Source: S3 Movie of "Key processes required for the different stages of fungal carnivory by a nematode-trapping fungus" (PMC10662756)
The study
The authors follow gene expression in the fungus Arthrobotrys oligospora after it meets the nematode Caenorhabditis elegans, then test selected genes. When starved and exposed to nematodes, this fungus forms adhesive net traps on its ordinary thread-like hyphae. One gene family they study encodes proteins with a DUF3129 domain, most with a predicted secretion signal.

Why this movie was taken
It is part of the description of where one DUF3129 protein, TEP1 (EYR41_003105), is found in living fungus. The strain expresses TEP1 fused to GFP, from a construct carrying 2 kb of sequence upstream of the gene. Green is TEP1-GFP; no other marker is mentioned. Single panel, no structures labelled. The printed clock runs from 0 to 50.752 s over 105 frames, about 0.5 s apart if evenly spaced. No scale bar is visible in the supplied frames; the microscope and the induction conditions for this movie are not stated.

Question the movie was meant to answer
Where is TEP1-GFP in the living fungus, and does its distribution change over about 50 s?

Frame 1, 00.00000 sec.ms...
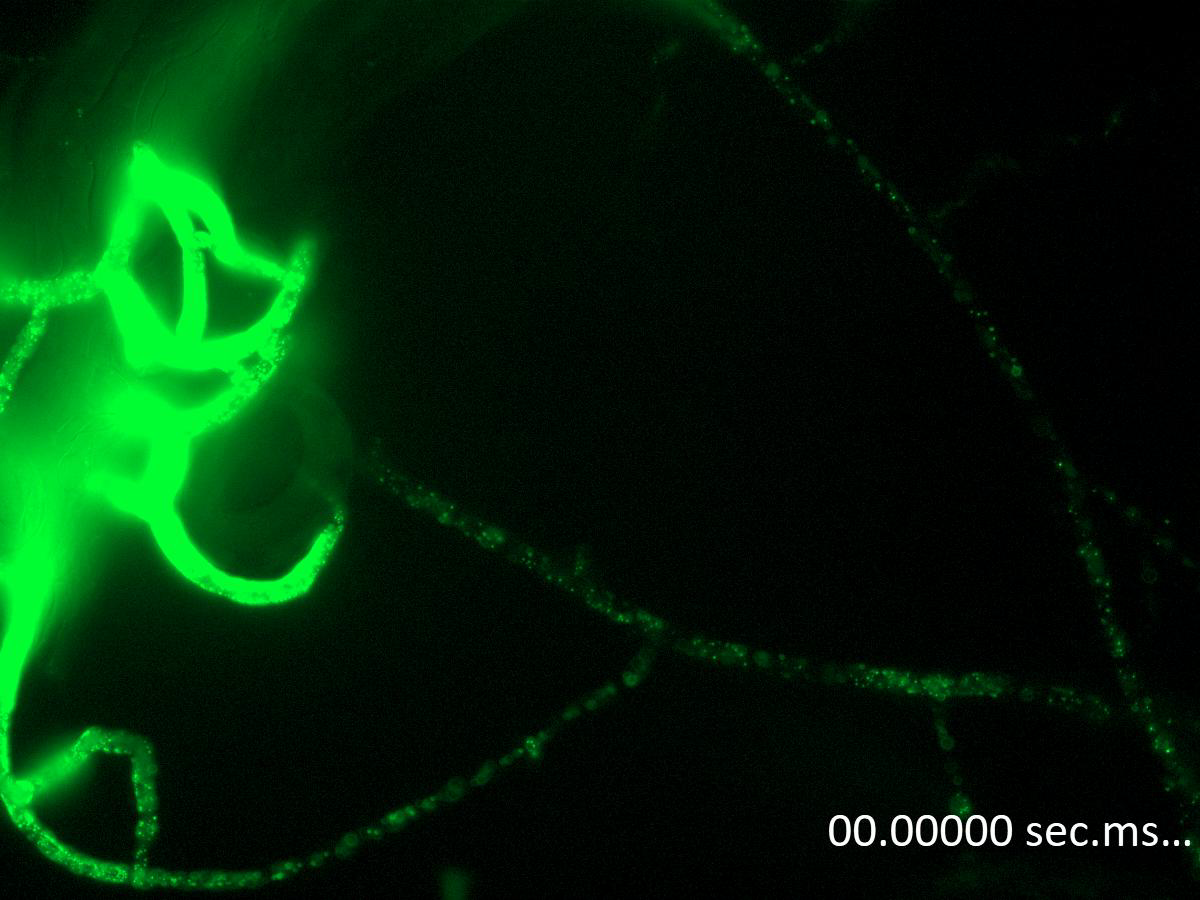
Arthrobotrys oligospora grows as a network of septate hyphae and, when starved near nematodes, turns some branches into looped adhesive traps. Here the traps are already built: thick, curved cells join into several loops beside the thin hyphae. They carry far more TEP1-GFP than the distant hyphae, consistent with higher expression or accumulation in trap cells, since the construct carries the gene's own upstream sequence.

Hyphae normally deliver secreted proteins by passing them through the endoplasmic reticulum and Golgi into vesicles, which travel on the cytoskeleton to the plasma membrane and release their cargo. Most DUF3129 proteins have a predicted secretion signal, so TEP1 may use this route. The hyphae fit that idea: TEP1-GFP sits in many small puncta and some larger round bodies. The puncta are probably secretory vesicles or endosomes, the larger bodies perhaps vacuoles, but no organelle marker tests this. Puncta also show in the dimmer ends of the loops; elsewhere the trap signal is saturated, so cytoplasm, vesicles and cell surface cannot be told apart.

Fifty seconds is too short for building traps or much new GFP, but long enough for vesicle traffic. The movie therefore asks whether these puncta move, and whether traps and hyphae differ.

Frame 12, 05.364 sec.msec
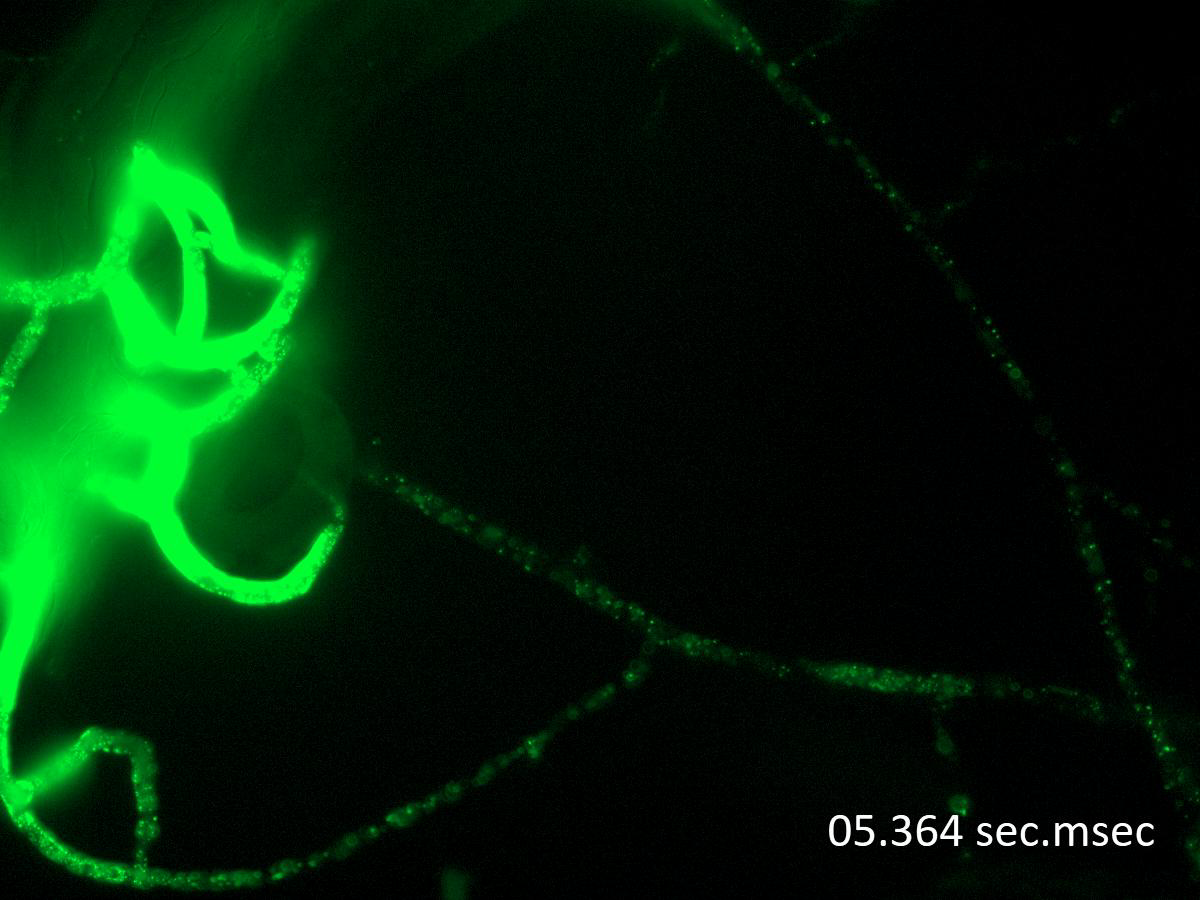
The hyphae are actively moving their TEP1-GFP compartments: within five seconds many puncta have changed places, while the hyphae and their branches stay put. The clearest shift is in the hypha running toward the traps, where a dense group of puncta beside a side branch has moved about two hyphal widths toward the trap side. Puncta ahead of the group and beyond the fork travel the same way. Larger round bodies in the side branch barely move, and the long hypha crossing farther from the traps mostly keeps its puncta in place, so the whole specimen has not drifted.

Two processes could do this. Motors could carry vesicles or endosomes along microtubules or actin, but early endosomes in other filamentous fungi typically run in both directions (PMC4148197). Pressure-driven flow through septal pores could instead push the cytoplasm along. The shared direction favours some flow, while the reshuffling of puncta within the group allows individual transport too. Net delivery to the traps is not shown.

The traps keep their shape and strong signal, and saturation hides traffic in most of them. Where signal is not saturated, in the thick cell entering the upper loops and in their outer arm, puncta rearrange within seconds without a common direction.

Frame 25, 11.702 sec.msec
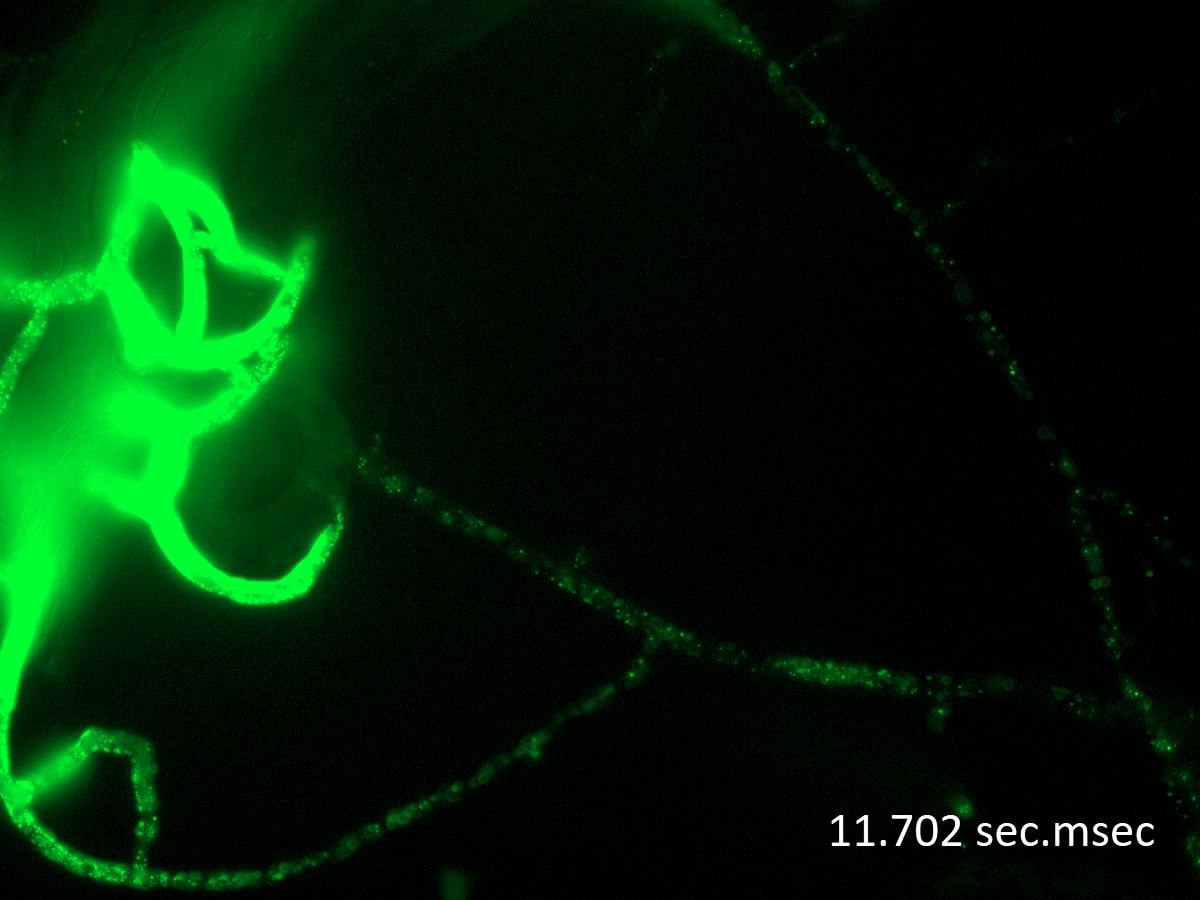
The cytoplasm in the hypha running toward the traps is probably flowing as a body, carrying TEP1-GFP compartments with it. The dense group of puncta advances gradually, by about two hyphal widths in six seconds, and keeps much of its length while clearing the side branch. Sparse puncta ahead of and behind it move in the same direction, almost none the other way. Motors pulling single vesicles would be expected to spread such a group out and to run both ways, so this shared movement favours bulk flow, although individual puncta still reshuffle within it.

One round body in the side branch has shifted toward the main hypha, so the bodies there are not the fixed reference my last note suggested; the flow may be drawing some contents out of that branch. The curved hypha that forks off nearer the traps holds its larger bodies in place, which rules out drift and shows that movement differs between compartments. Its septal pore may be closed, as Woronin bodies can do in related fungi, or pressure there may simply be balanced.

The traps keep their shape and brightness while puncta in their unsaturated stretches go on rearranging locally; delivery into them is still not shown.

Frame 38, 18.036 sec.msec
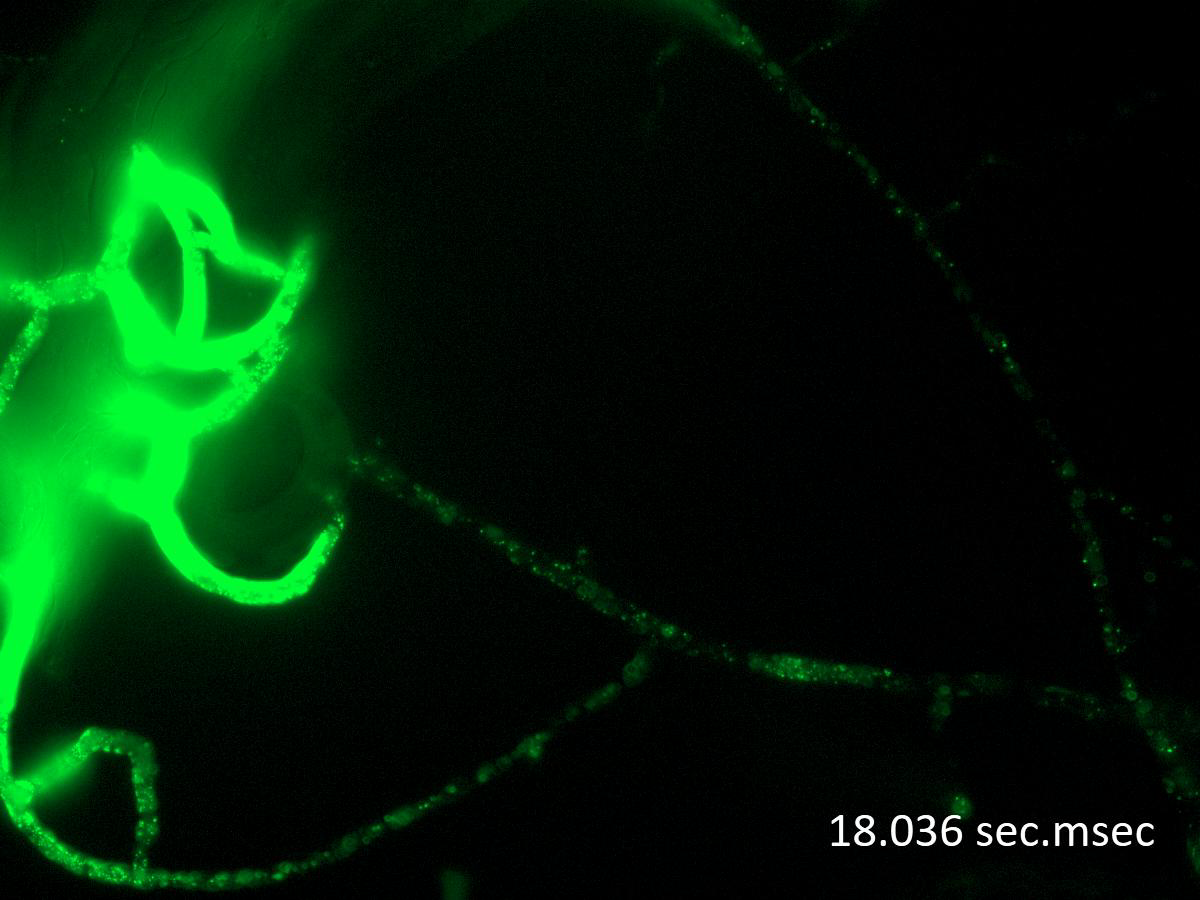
The dense group of TEP1-GFP compartments keeps moving toward the fork, but more slowly: it advances a little over one hyphal width in six seconds, about two-thirds of the earlier rate. It still moves as a unit, with its brightest signal now toward the leading end. The cluster near the fork moves on too, by about one hyphal width, so the sparse stretch between them keeps nearly the same length. Beyond the fork compartments also travel trapward, and one bright body covers about three hyphal widths in this interval. The whole visible hypha is therefore streaming, with some bodies carried faster than the crowded group, either because they lie in a faster part of the flow or because motors add to it. Crowding of large organelles, or a septum, might explain the slower group; neither can be seen.

In the curved hypha, small bodies beside the fork give way to one larger round body, while those farther along stay in place. My earlier statement that this hypha holds all its larger bodies still was therefore too broad. Vacuole fusion or swelling could explain this, as could a body turning or rising into focus.

The traps keep their shape and strong signal, with only local rearrangement of their visible puncta.

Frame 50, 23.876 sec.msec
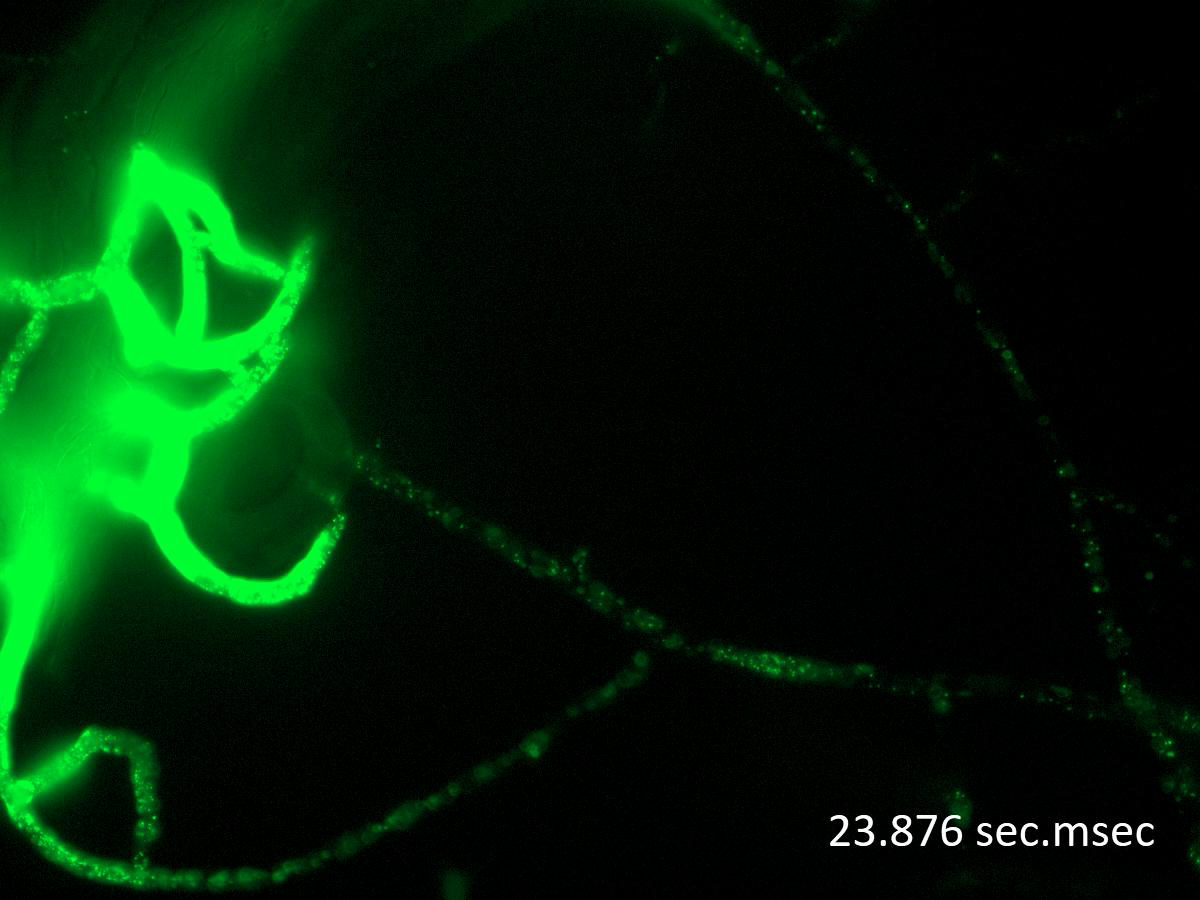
The stream in the hypha leading toward the traps continues through the fork at much the same pace as before: the dense group of TEP1-GFP compartments advances a little over one hyphal width in six seconds, without a clear pause. The cluster at the fork also slides about a hyphal width toward the traps, and a round body appears behind it. Compartments beyond the fork keep moving the same way, so one stream seems to run past the fork, which gives no sign of being sealed, although no septum is visible.

The group's rear lags, so the group lengthens and its leading puncta close some of the gap to the cluster ahead. Uneven drag on crowded organelles or faster flow near the front could cause this, as could motor transport acting on some compartments, so coherent movement alone cannot identify the driving force.

In the curved hypha, the large body beside the fork appears as smaller bodies again, weakening my fusion idea and favouring overlap, rotation or focus. The traps keep their shape, and entry of this material into them remains unseen.

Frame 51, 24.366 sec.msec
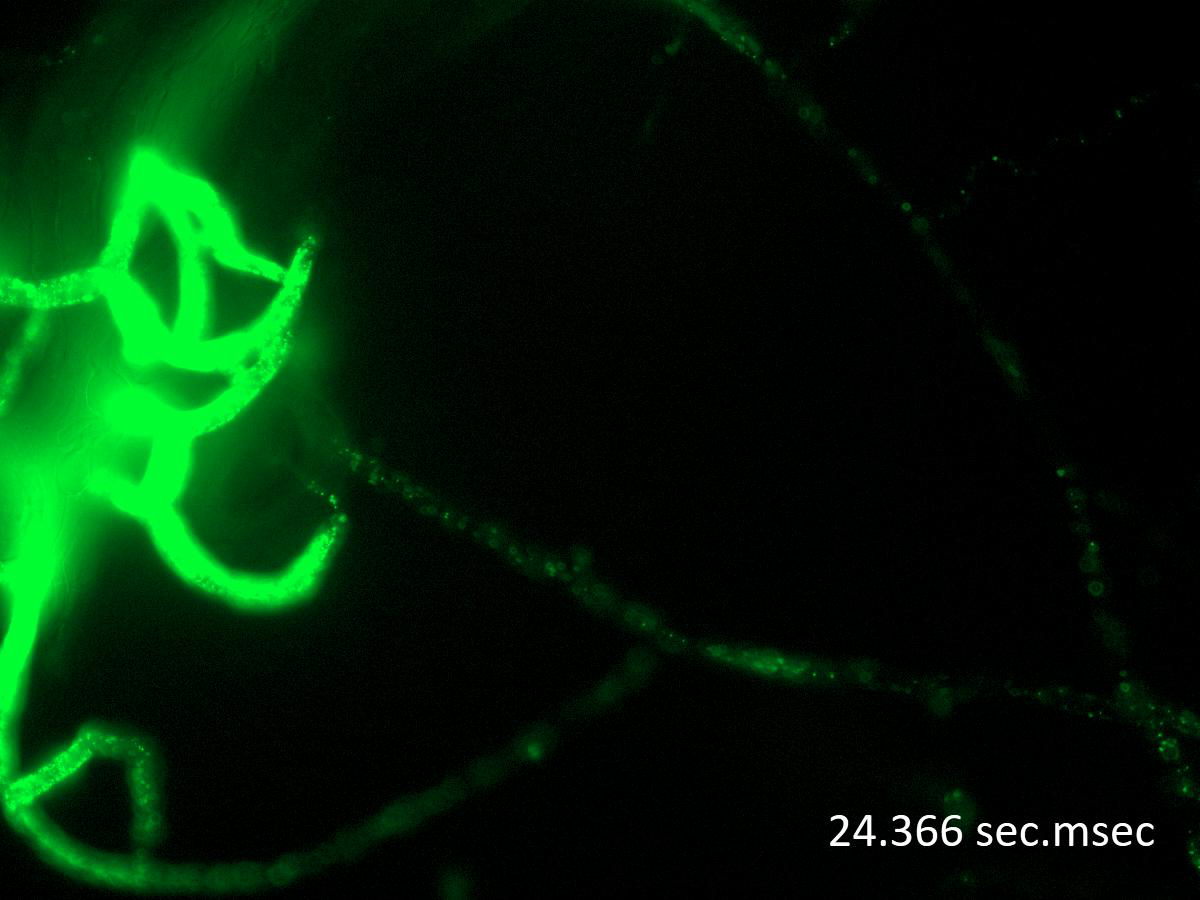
The fungus itself probably changes little in this half second; a focus shift now shows a different depth of it. The curved hypha blurs along its whole length while puncta sharpen in a thin side hypha far from the traps, too widespread and sudden for TEP1-GFP to have redistributed. The dense group in the hypha leading to the traps stays near its last position, so this interval adds no clear transport.

The new depth shows that the lower trap arm does not end at its apparent tip: a short row of TEP1-GFP puncta continues beyond it, probably in a part curving out of the earlier plane. This fits the three-dimensional nets known in this species. Puncta are also clear along the outer arm of the upper loops, so trap cells too contain, or carry at their surface, discrete TEP1-GFP structures.

Several bodies in the distant hypha look like rings. TEP1-GFP could line a vacuole or endosome membrane, but defocused puncta can also look like rings.

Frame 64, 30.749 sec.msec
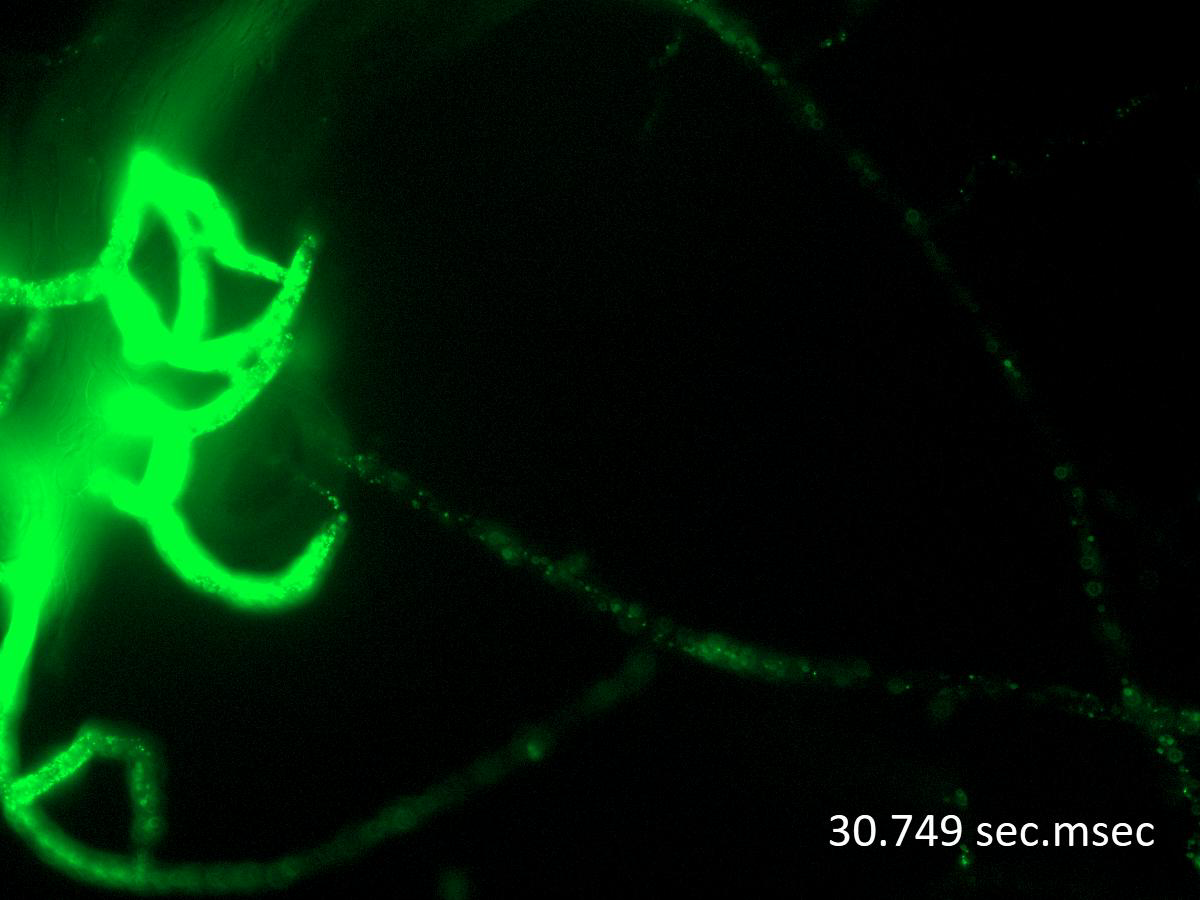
The hypha leading to the traps carries TEP1-GFP compartments toward the fork at a fairly steady and now faster pace. The dense group advances about two hyphal widths in six seconds, roughly one and a half times its rate before the focus change, and its leading puncta narrow the sparse gap before the fork. A large round body just behind barely moves, so the group is leaving it behind, while small bodies farther back keep creeping trapward. Free flow should carry them all, so the large body is probably wedged or tethered while cytoplasm passes around it, or motors are moving the smaller compartments selectively.

Past the fork, small puncta line up singly between larger bodies, but reshuffling and slight focus changes prevent me from tracing any of them back to the group. The curved hypha's large body stays put, so movement remains confined to certain hyphae and compartments.

The row of puncta beyond the lower trap arm persists, supporting a real continuation of the trap. The traps otherwise keep their shape, and their visible puncta shift only locally, with no visible delivery.

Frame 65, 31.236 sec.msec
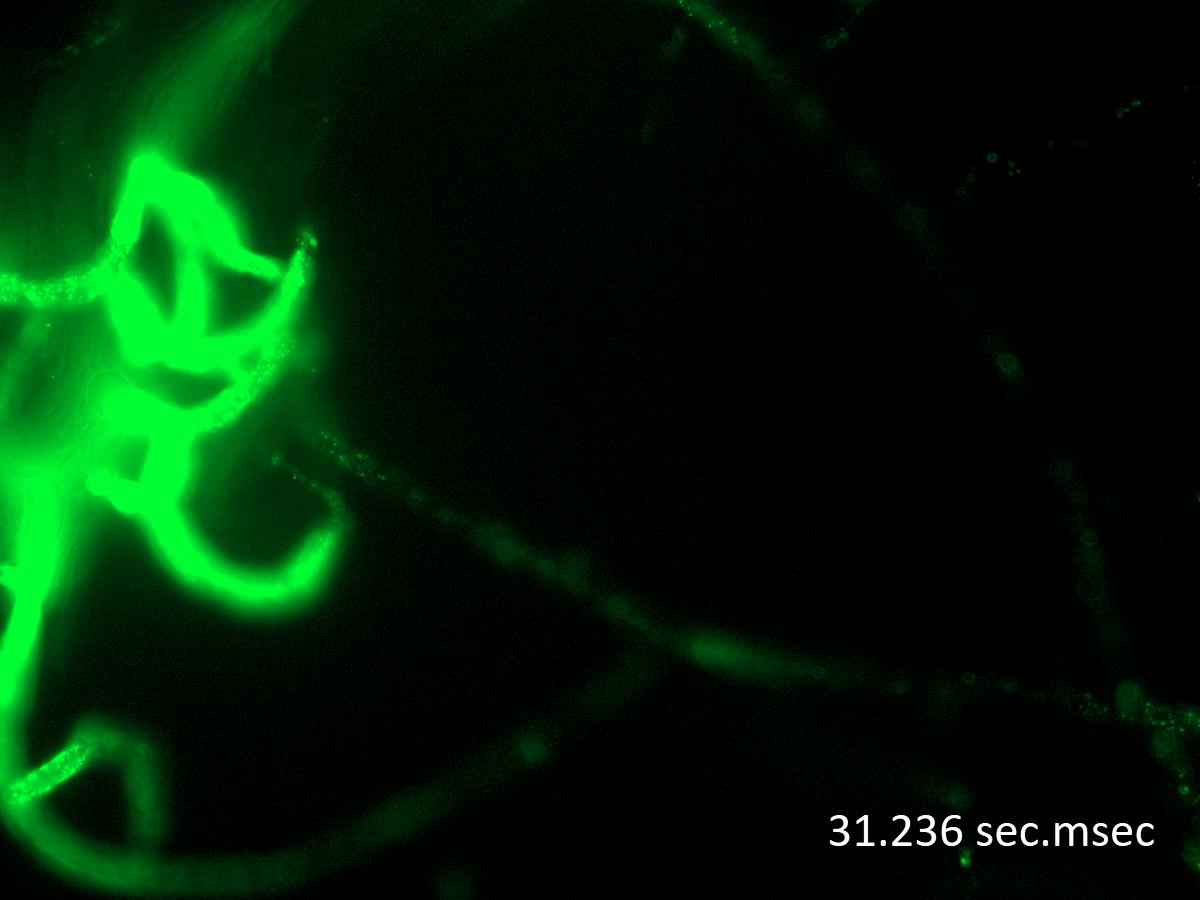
The fungus probably redistributes little TEP1-GFP in this half second; focus has moved to another depth, blurring most of the hypha that leads to the traps along with the curved hypha. The dense group's brightest part stays near its last position, so no transport can be read from this interval.

The new depth does reveal more of the trap's shape. The lower arm continues as a dim, curved segment whose row of puncta now reaches a small round body, strengthening the idea that this arm curls through depth. The hypha's puncta also extend closer to the upper loops, but no junction is visible, so it may join them or simply pass by. In the small loop near the curved hypha, one arm shows dense puncta while the other blurs, as expected for a tilted loop.

In a distant side hypha, a former bright point now looks like a ring. That favours defocus over my suggestion of TEP1-GFP lining vacuoles, at least there.

